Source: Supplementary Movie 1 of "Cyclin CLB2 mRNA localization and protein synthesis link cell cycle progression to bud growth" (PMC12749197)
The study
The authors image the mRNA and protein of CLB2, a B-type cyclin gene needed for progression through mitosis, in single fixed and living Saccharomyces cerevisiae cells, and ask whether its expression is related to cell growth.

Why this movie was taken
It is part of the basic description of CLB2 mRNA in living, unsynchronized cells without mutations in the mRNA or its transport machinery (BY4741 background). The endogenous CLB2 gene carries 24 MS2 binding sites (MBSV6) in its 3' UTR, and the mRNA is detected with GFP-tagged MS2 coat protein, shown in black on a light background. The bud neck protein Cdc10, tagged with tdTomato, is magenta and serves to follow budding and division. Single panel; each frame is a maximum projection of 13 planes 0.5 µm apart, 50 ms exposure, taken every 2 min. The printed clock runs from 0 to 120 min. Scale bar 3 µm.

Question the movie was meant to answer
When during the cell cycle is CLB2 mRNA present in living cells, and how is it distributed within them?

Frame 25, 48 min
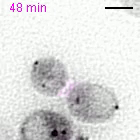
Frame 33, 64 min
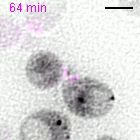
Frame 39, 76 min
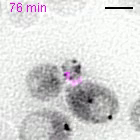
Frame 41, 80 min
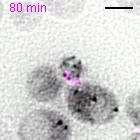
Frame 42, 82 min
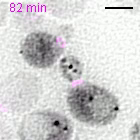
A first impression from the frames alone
In all three followed buds, a late CLB2 punctum sits at the tip, and in the mother's two buds it is the last before the bud looks empty. Seen: one tip punctum remains at 38-46 min in bud 1 and is still there at 50 min. One remains at 100-102 min in bud 2, and one bright tip spot is present at 114-116 min in the daughter's bud. Before clearance the puncta were spread through the bud, so random decay should not leave survivors at the same place each time. Inference: a tip-anchored pool may be protected from decay, or untranslated or decay-resistant mRNA may be held by tip cortex or actin. The background does not predict a spatial order of loss.

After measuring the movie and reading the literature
Late CLB2 dots near bud tips, unexplained
In each of the three yeast buds followed, a lone late CLB2 reporter dot was seen near the tip at some point, but it was the last dot in only one of the two buds that cleared, and equally lasting dots sat at the far poles of the mother and daughter cells, so protection at the bud tip is not shown.

The tests that would show protection at the bud tip cannot be run here: many buds, loss of She2/She3, actin disruption, and coding-sequence probes on the dot. The available test, whether the last dot is at the tip, came out 1 of 2 for buds that cleared.

What is seen? In the first bud, one dot alone stands clear of cell texture (score 61-101 against 25-32) from 36 to 46 min, in the distal part and within 40 degrees of the tip axis. It is last seen at 50 min. Earlier dots in that bud were scattered, 21% near the tip. In the second bud a fainter tip-side dot is alone at 100 and 102 min (45, 55), but the last dot detected, at 108 min, is near the neck (54). I previously called that neck dot brighter; it is equal, and present in only one frame, so it may be a late arrival. In the daughter's bud a tip dot is alone at 114-118 min, followed by an interior one at 120 min, before clearance is complete. Thus a lone tip-side dot occurs in 3 of 3 buds. With 36% of earlier puncta already near the tip, chance gives this about 5% of the time, before allowing for choosing the pattern after seeing it.

Two things weaken a tip-specific cause. First, bright dots occupy the mother's pole away from its buds in 54 of 55 frames and the daughter's non-budding pole in 20 of 20 frames, although jumps mean that one continuous dot is not proven. Second, the published half-life of 3.8 min would leave a last molecule alone for 14 min in about 8% of buds. Softer focus in the daughter from 52 to 80 min may also affect when its bud seems to empty.

The cause is untested. The dots may be mRNA clusters, fragments, coat-protein aggregates or granules such as P-bodies, which travel into buds (PMC4053424). Matching coding and MS2 counts argue against widespread fragments, not against one odd focus.

The paper shows bud enrichment, clearance by telophase and a modelled bud anchor, but not where the last dots sit. Its bud fraction falls at 44-50 min. One other movie was opened and is too short.

I keep this: late tip-side dots in 3 of 3 buds, last in 1 of 2, cause unknown.

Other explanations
1. Tip-anchored, decay-protected mRNA (first reader). For: lone tip-side dots in 3 of 3 buds, bud 1 for at least 10 min. Against: last in only 1 of 2 buds; persistent foci at non-bud poles. Needed tests (She2/She3 loss, actin or polarisome disruption, coding-sequence smFISH on the dot, many buds) cannot be run here. About 15%.

2. P-body-like granule carried into the bud. For: P-bodies, usually one per cell, move irreversibly into the daughter through the RNA transport machinery (PMC4053424). Against: no marker here; the mother keeps a bright focus. About 15% for bud 1's dot; overlaps the best explanation.

3. Focus loss. Daughter edge sharpness falls from 9.1 (48 min) to 7.1 (52 min) and 5.6 (80 min), and returns to 9.1 at 82 min when the view shifts. The time of 'emptying' and the 82 min dot may be partly optical. Against: mother foci remain sharp. About 15% as a contributor to timing; it does not explain the lone dot at 36-46 min.

4. MS2 fragments or MCP aggregates. For: bright foci outlive the expression period in the mother. Against: per-cell coding and MS2 counts agree, r=0.92 with MCP, although this bulk agreement would not reveal one odd focus per cell. About 10%; overlaps the best explanation.

5. Noise: excluded for bud 1; bud 2's dots (38-55) are modest against texture of 25-32.

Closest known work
Nearest independent paper, opened: PMC4053424, usually single P-bodies travel one way from mother to bud through the RNA transport machinery. Same: bright RNA granule retained in the bud. Differs: Edc3-GFP protein marker, not CLB2 mRNA; no mitotic clearance. Left as new: only the description of a late lone CLB2 dot in the tip half of 3 of 3 buds, last in 1 of 2.

PMC12749197 (opened, source): bud localization, mitotic decay and modelled anchor; no position of survivors.
PMC7650813 (opened, passages): MFA2 mRNA and P-bodies at the shmoo tip; cites local protection as a mechanism and confined ASH1 movement at the bud cortex. Mating cells, other mRNA.
PMC11941160 (opened, passages): CLB2 mainly in the G2 bud by smiFISH in fixed cells.
PMC4117797 and PMC4429581: search openings only; ASH1 repression, and a CLB2 bud-sizer model.
Searches found no direct match.

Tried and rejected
The first bud mask merged cells; the radial contour is poor at frames 55 and 57 and missed tip dots at 102, 116 and 118 min, so I listed all peaks without it. That corrected my reading of bud 2: its tip dot is as bright as the later neck dot. A nearest-neighbour tracker lost the mother's pole dot and bud 1's dot; windowed peaks were used, and these do not prove identity. My earlier 55/55 for the mother's pole becomes 54/55, because at frame 59 the maximum is at the window edge. No repeated frames; view jumps at 80-82 and 114 min.

